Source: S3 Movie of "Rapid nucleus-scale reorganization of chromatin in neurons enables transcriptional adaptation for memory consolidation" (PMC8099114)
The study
The authors image fluorescently tagged histones in mouse cortical neurons, in culture, in brain slices and in living animals, and ask how chromatin in the nucleus behaves when neuronal activity or experience changes.

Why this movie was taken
It tests a photolabelled mark as a way to follow chromatin. Primary cortical neurons from newborn mice, 14-16 days in culture, express H2B::mCherry (all chromatin) and H2B::PaGFP (fluorescent only where photoactivated). After the first time point a 405 nm laser labels a narrow line across each nucleus. Spinning-disk confocal, every 10 min; printed clock -80 to 120 min. The header reads Control at the start and Cocktail at the end; a drug cocktail that raises neuronal activity (bicuculline, noradrenaline, carbachol, dopamine, serotonin) is added at time 0. Rows: cells #1-3. Columns: H2B::mCherry, H2B::PaGFP, Granularity Index plot (unevenness of mCherry, normalised to time 0), Circularity Index plot (shape of the photolabel: 0 thin line, 1 circle). Traces: black before, red during cocktail. Scale bar length not stated.

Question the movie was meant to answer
Do the chromatin pattern and the shape of the photolabel change before or after cocktail addition, and if so when and how do the two channels compare?

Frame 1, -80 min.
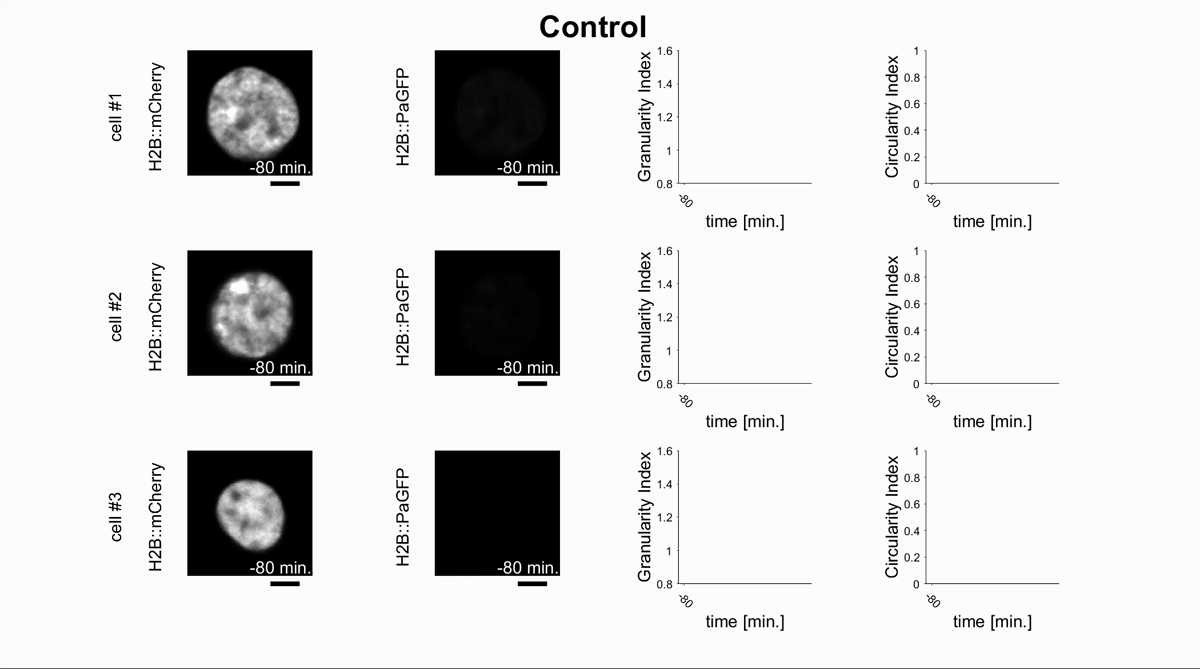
These are three nuclei of non-dividing cortical neurons, each holding its genome as DNA wrapped around histone octamers. H2B is a core histone that, in other cells, exchanges only slowly once in a nucleosome, so H2B::mCherry maps chromatin density and a photoactivated patch of H2B::PaGFP should stay with the chromatin it marks. Synaptic activity normally reaches the nucleus through calcium and kinase signalling, which switches on activity-dependent genes. The cocktail will drive that pathway by blocking GABA-A inhibition and supplying neuromodulators, and the experiment asks whether chromatin condenses, decondenses or moves as a result. A line should keep its shape if chromatin holds its place, and become distorted or rounded if chromatin rearranges or the labelled histones spread.

The neurons are now at baseline, before labelling and before the drugs. Their chromatin is unevenly packed but mostly diffuse: H2B::mCherry fills each nucleus with a soft mottle, with dense foci in cells 1 and 2 that are probably chromocenters, the clustered pericentromeric heterochromatin of mouse cells, and H2B-poor hollows that are probably nucleoli. The nuclear outlines are smooth and rounded. H2B::PaGFP is almost dark, as expected before photoactivation, so later signal can be credited to the labelled line.

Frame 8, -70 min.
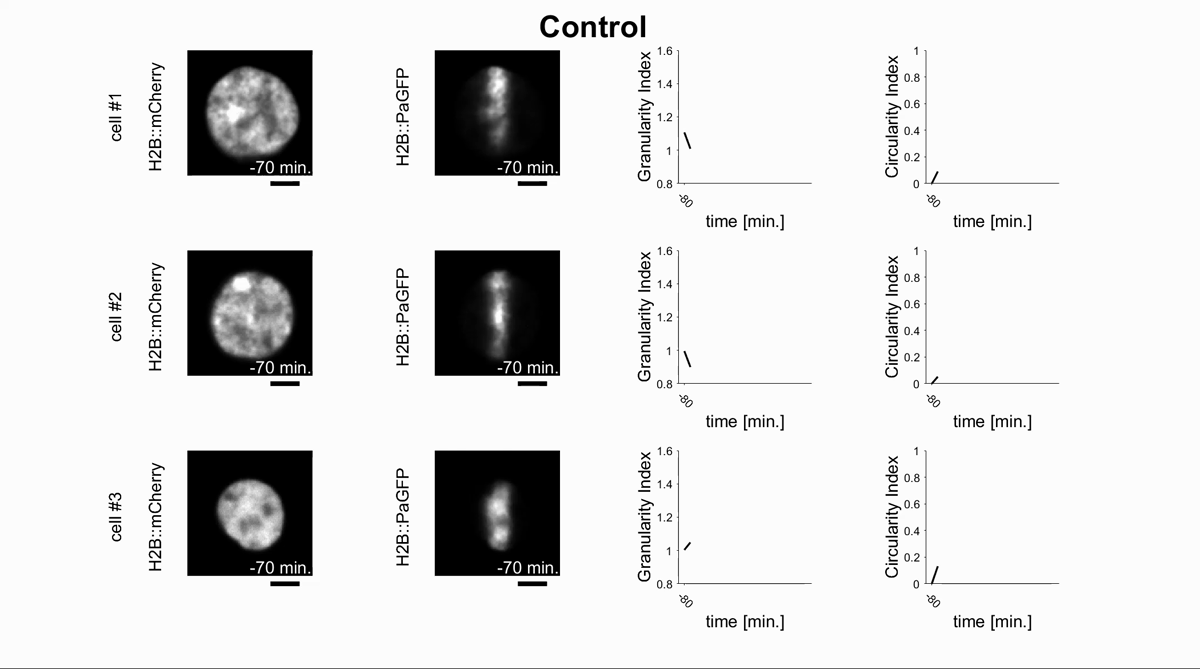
The 405 nm laser has now switched on H2B::PaGFP in a stripe across each nucleus, and the labelled histones are staying where they were marked. Free H2B would probably spread through the nucleus within seconds to minutes, so the dark flanks suggest that most labelled H2B is held in nucleosomes. The stripe is patchy because it reports how much chromatin lies along the laser's path: in cell 3 its dim gap lines up with an H2B::mCherry-poor hollow, probably a nucleolus.

H2B::mCherry shows no shared condensation or loosening. Granularity falls by about 0.1 in cells 1 and 2 but rises slightly in cell 3. The hollows in cell 3 look rearranged, perhaps by nuclear rotation or a small focus shift, though local chromatin movement is possible. Circularity reaches only about 0.05-0.12; its rise from zero reflects the label appearing, not a line rounding up. These low values are the useful pre-drug reference.

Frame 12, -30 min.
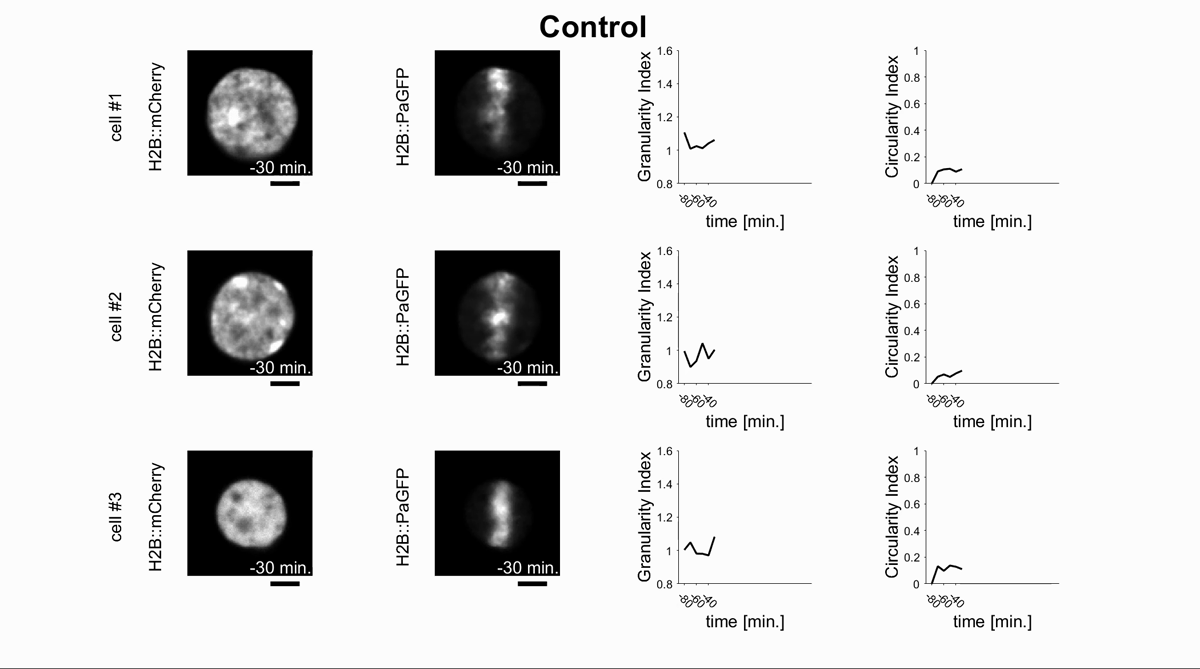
The neurons, still undrugged, hold their chromatin largely in place: after 40 min the H2B::PaGFP label still forms a stripe across each nucleus, with circularity near 0.1 in all three cells. Most labelled H2B has therefore stayed local, as expected for nucleosome-bound histone. The stripe edges in cells 1 and 2 have become more ragged, and circularity in cell 2 creeps up from about 0.05 to 0.1. Small local chromatin movements could do this. The faint flanks there may reflect a little histone exchange, or brightness rescaling as the label dims.

Chromatin packing shows no sustained trend. Granularity wanders by about 0.05 in cell 1, 0.14 in cell 2 and 0.1 in cell 3, whose last rise, to about 1.08, is a single point. The dense foci at cell 2's nuclear edge appear, fade and return between time points, so they are probably chromocenters passing through the focal plane as the nucleus shifts or turns, rather than new heterochromatin. This wobble sets the size a drug effect must exceed.

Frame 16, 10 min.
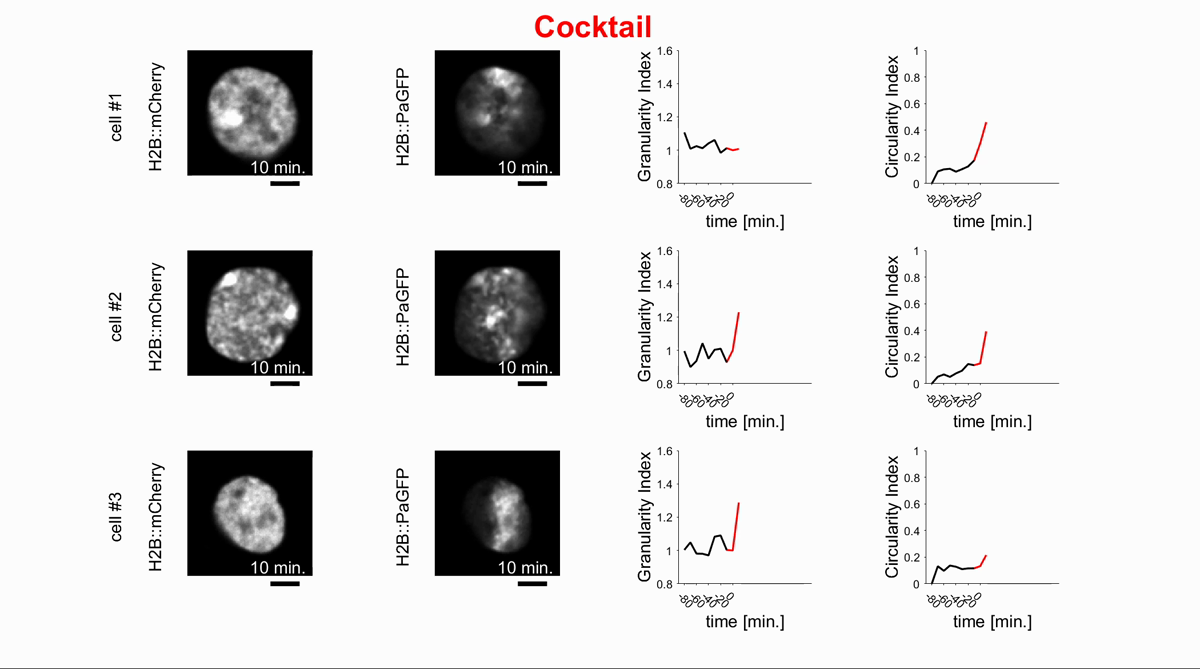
Chromatin in cells 2 and 3 reorganises within about 10 min of the cocktail: granularity, at 1.0 at time 0 and never above 1.1 in these cells while undrugged, jumps to about 1.23 and 1.29. In cell 2 the diffuse H2B::mCherry mottle becomes fine clumps, and H2B::PaGFP breaks into grains reaching well outside the stripe as circularity rises from 0.15 to 0.39. In cell 3 the fine grain is only beginning and hollows persist, but the nucleus becomes oblong and notched and its label broad and bent (circularity about 0.2). Both outlines widen, by about 17% in area in cell 2 and 8% in cell 3, and cell 2's edge foci lie in new places, so swelling, flattening or a new focal plane may add to these changes. Calcium entry could compact chromatin this quickly, without new transcription: in hippocampal neurons, chromatin clusters within 30 s of strong depolarisation, and in culture this needs external calcium (PMC6062868).

Cell 1 behaves differently. Its stripe breaks up around a hollow that is also H2B::mCherry-poor, and circularity climbs from 0.17 at -10 min to 0.30 at time 0 and 0.46 now, while granularity stays near 1. This rise starts too early to credit cleanly to the drugs. Chromatin movement or nuclear tilt could cause it, helped by the stripe losing contrast against its flanks.

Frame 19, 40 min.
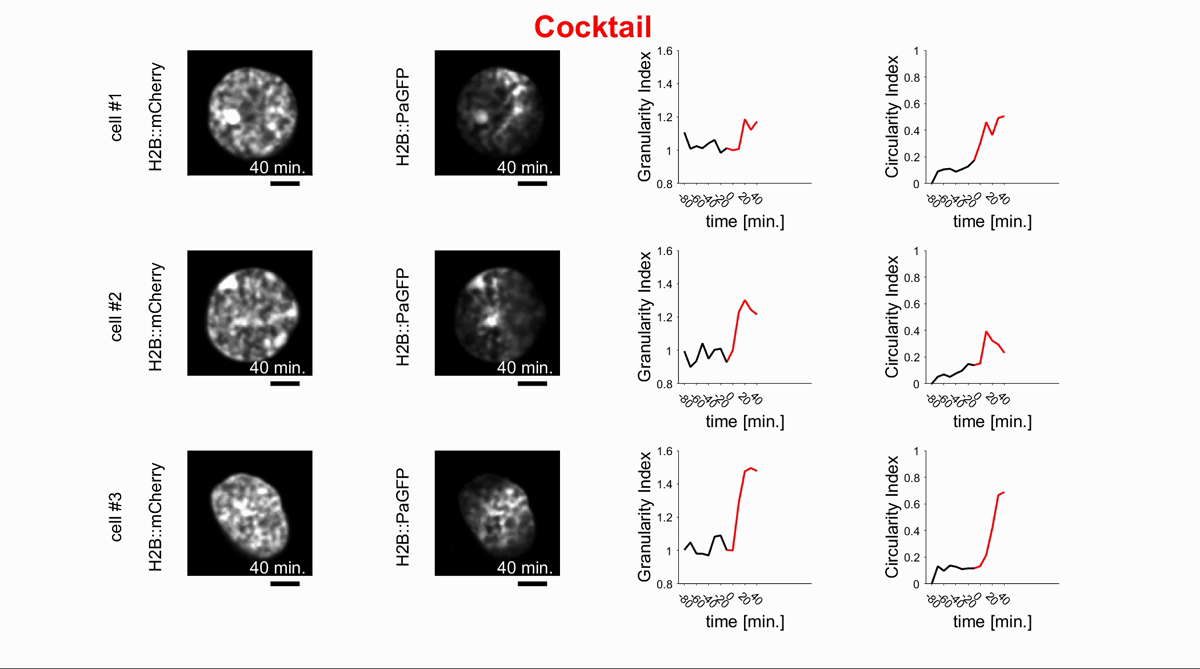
Chromatin in all three neurons has now condensed into coarse clumps separated by H2B-poor channels, and the state persists rather than flickering. Cell 1 joins late: its granularity jumps from 1.0 to about 1.18 at 20 min and holds near 1.12-1.18. Cell 2 peaks at about 1.30 at 20 min and has eased to 1.22. Cell 3 is strongest, reaching about 1.47 by 20 min and then levelling off as its large hollows give way to a mesh of clumps. The nuclei do not shrink: by 30 min cell 3's outline is about 30% larger in area than at time 0 and cell 2's about 20%, while cell 1's hardly changes. Swelling, flattening or a change of focal plane could explain the widening.

The label follows at its own pace. In cell 3, circularity climbs from 0.2 to about 0.7, mostly by 30 min, as the stripe becomes a broad network of grains. In cells 2 and 3 these grains coincide increasingly with H2B::mCherry clumps, so compaction probably gathers the marked chromatin along with the rest. In cell 2, circularity falls from 0.39 to 0.24 and grains beyond the stripe fade, possibly because they leave the focal plane. Sustained calcium or ionic changes, or energy stress from heavy firing, could maintain the compaction; in HeLa cells, ATP depletion compacts chromatin reversibly within 10 min (PMC3694102).

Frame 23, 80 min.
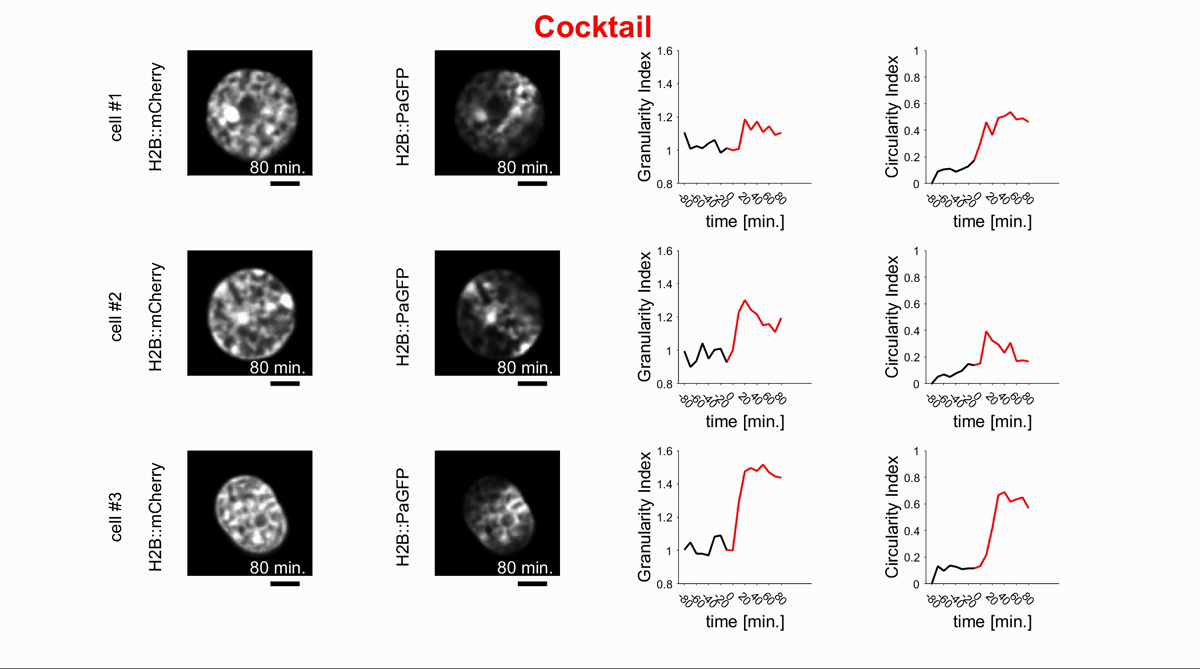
Chromatin in all three neurons stays clumped but has stopped condensing further, and only cell 3 shows a clear easing. Granularity wavers between about 1.17 and 1.09 in cell 1 and dips to 1.11 at 70 min in cell 2 before returning to about 1.19. In cell 3 it peaks near 1.5 at 50 min, then eases to 1.44 while the nuclear outline shrinks part of the way back and its notch smooths out. Weaker firing, through receptor desensitisation or synaptic depression, might lower the calcium or ionic drive, but activity is not measured here.

The marked chromatin keeps to the same structures. In cell 1, H2B::PaGFP remains on the same dense focus and curved strand, beside a round and darkening H2B-poor hollow, probably a nucleolus, as expected if nucleosomes retain the label. The label is past its roundest: circularity falls from a peak of 0.54 at 50 min to 0.46 in cell 1, and from 0.69 to 0.57 in cell 3.

Circularity in cell 2 falls to 0.17, near its value at time 0, yet its label now runs obliquely through dense foci to the nuclear edge, so the original stripe has not been restored. Grains reappear on its flank as the pattern in both channels swings round the nucleus by roughly 10-20 degrees, so nuclear turning probably contributes.

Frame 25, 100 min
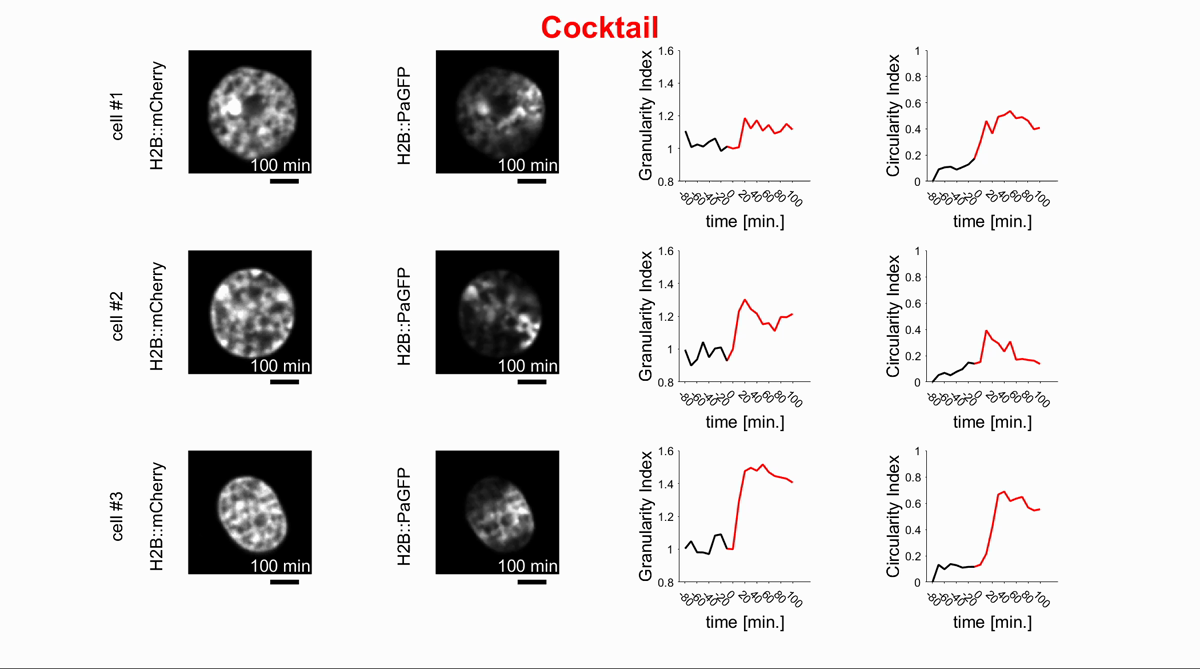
The chromatin in all three neurons stays condensed, about 100 min into the cocktail, but only cell 3 keeps relaxing, with granularity easing from 1.44 to 1.41. Cell 1 wavers between 1.10 and 1.15 and cell 2 holds near 1.2. Continued firing or a slowly reversible compacted state could explain the persistence.

The label becomes slightly less round: circularity falls from 0.46 to 0.41 in cell 1 and barely changes in cell 3, near 0.55. In cell 1 the dense focus and labelled strand turn about the nuclear centre together, by roughly 20 degrees in 20 min, so the nucleus is probably rotating and carrying its marked chromatin with it. In cell 2 circularity returns to about 0.14, its time-0 level, while chromatin remains clumped, so label shape and compaction report different things. Cell 2's central focus, bright until 90 min, nearly disappears from H2B::mCherry and H2B::PaGFP together. That fits a probable chromocenter leaving the focal plane as the nucleus turns, better than labelled histone being lost from it.

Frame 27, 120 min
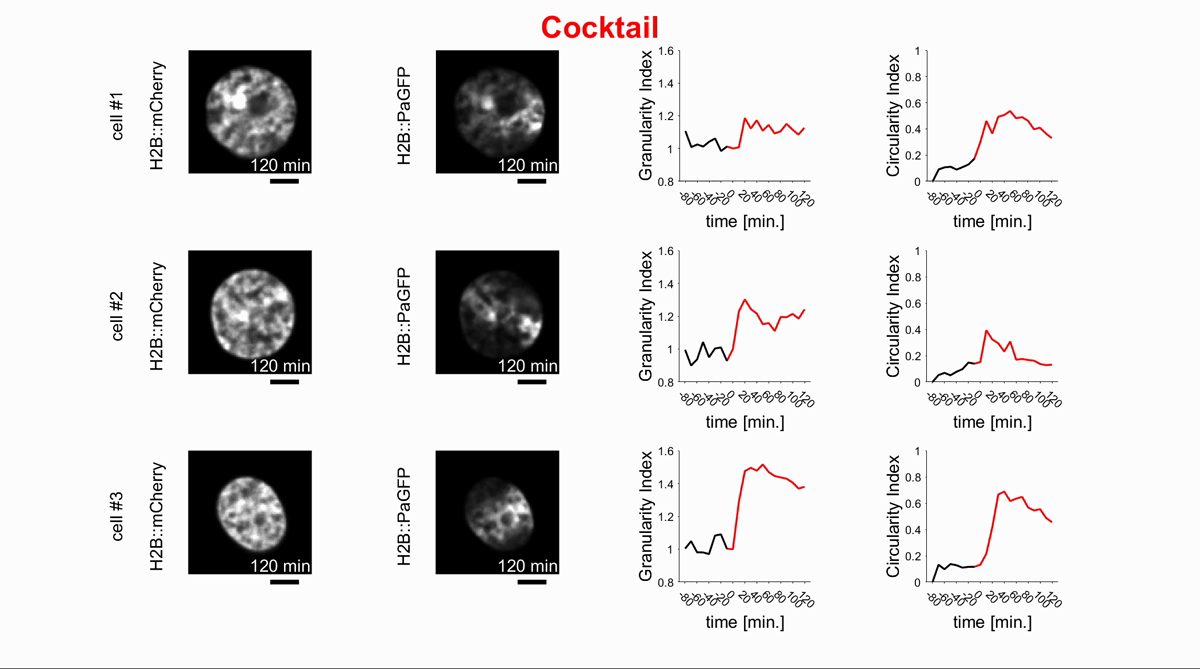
Chromatin in all three neurons is still clumped two hours into the cocktail, so the compaction outlasts its fast onset. Granularity ends near 1.12 in cell 1, 1.24 in cell 2 and 1.38 in cell 3. Cell 3 keeps a rounded H2B-poor hollow bordered by labelled chromatin, probably a nucleolus or a space between clumps. The widened outlines of cells 2 and 3 have shrunk back to within about 5% of their time-0 area, though cell 3 stays oblong.

The marked chromatin keeps losing roundness in cells 1 and 3: circularity falls steadily from 0.41 to 0.33 and from 0.55 to 0.46, while cell 2 stays near 0.13. Cell 1's nucleus turns a further 20-30 degrees, its focus and labelled strand moving together. Partial relaxation, tilting or label dimming could each contribute to the loss of roundness. Cell 2's central focus returns in H2B::mCherry and H2B::PaGFP together at 110 min, supporting a labelled chromocenter that had moved out of focus.

Overall, compaction follows drug addition within 10-20 min in every cell. Label shape changes less consistently: it starts early in cell 1, is transient in cell 2 and trails compaction in cell 3. Untreated neurons in the same study keep a steady granularity for two hours, which makes drift an unlikely cause of the clumping. No untreated photolabelled neurons are shown after time 0, so phototoxicity, and drift in label shape, cannot be excluded.

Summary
Cortical neurons pack DNA around histones, and H2B::mCherry maps that packing while photoactivated H2B::PaGFP marks one strip of it. During the baseline (-80 to -10 min) chromatin was softly mottled, with granularity wandering by about 0.1-0.15. From -70 min the label stayed a stripe, so most marked histone was held locally, probably in nucleosomes.

After the cocktail, chromatin gathered into clumps separated by H2B-poor channels. Granularity rose by 10 min in cells 2 and 3 and by 20 min in cell 1, peaking at about 1.18 in cell 1, 1.30 in cell 2 and 1.5 in cell 3. It stayed above time 0 to 120 min (about 1.12, 1.24 and 1.38). The stripes broke into grains and strands: circularity peaked near 0.54 in cell 1 (50 min), 0.39 in cell 2 (10 min) and 0.69 in cell 3 (40 min), then fell. Late on, the nuclei of cells 1 and 2 turned, carrying their marked chromatin round with them.

Strong firing probably drives compaction through calcium or ionic changes, but this movie measures neither activity nor ions. In hippocampal neurons, strong stimulation clusters chromatin within 30 s, and in culture this needs external calcium (PMC6062868). In this study's S2 movie, adding BDM with the cocktail abolishes the granularity rise. BDM inhibits myosin ATPase but has off-target effects, including on mitochondrial respiration (PMC4760411), so that does not identify a motor.

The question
Partly answered. Before the cocktail both readouts change little, except that circularity creeps up in cell 2 and rises in cell 1 to about 0.30 by time 0. Afterwards chromatin becomes granular in every cell by 10-20 min and stays so (40, 80 and 120 min frames, against -30 min). Label shape also changes in every cell but does not track granularity: it leads in cell 1, rises with it but only transiently in cell 2, and trails by about 10 min in cell 3. The two channels agree on the chromatin structures they share: in cells 2 and 3 labelled grains coincide with H2B::mCherry clumps more closely after the drugs than before, and dense foci move, vanish and return in both. The study's six untreated neurons (S1 and S2 movies) stay within about 0.92-1.10 in granularity to 120 min, while its six other cocktail-treated neurons peak at about 1.2-1.4, so the drugs are the likely cause of the clumping. Those neurons carry no photolabel, so the cause of the label-shape changes is less certain, as three cells, one optical plane, nuclear turning and label dimming all affect them.

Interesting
1. The nuclei do not visibly shrink as chromatin clumps. By 30 min the outlines of cells 2 and 3 are about 20% and 30% larger in area, returning to within 5% of time 0 by 120 min, while cell 1's barely changes. Chromatin may separate internally from nucleoplasm rather than being squeezed by water loss. Confidence is moderate to low, because one plane cannot give volume and other cocktail-treated nuclei in the S2 movie do not widen consistently. Three-dimensional imaging with a nuclear-envelope marker, compared with hyperosmotic medium, would test this.

2. H2B-poor hollows become round and sharply bordered once chromatin has clumped: cell 1's is visible from 20 min and darkens until about 90 min, and cell 3's is clear from about 50 min, with labelled chromatin beside or around them. Nucleoli may be remodelling, or chromatin may be condensing around existing ones. Confidence is low; a fibrillarin or nucleophosmin marker would tell.

3. Response strength differs between cells, with cell 3 gaining about 0.5 in granularity and cell 1 under 0.2. Cell type, firing level or plane could explain this. The difference is clear here, its cause unknown. Calcium imaging in the same cells, with tetrodotoxin to block firing and cell-type markers, would test it.

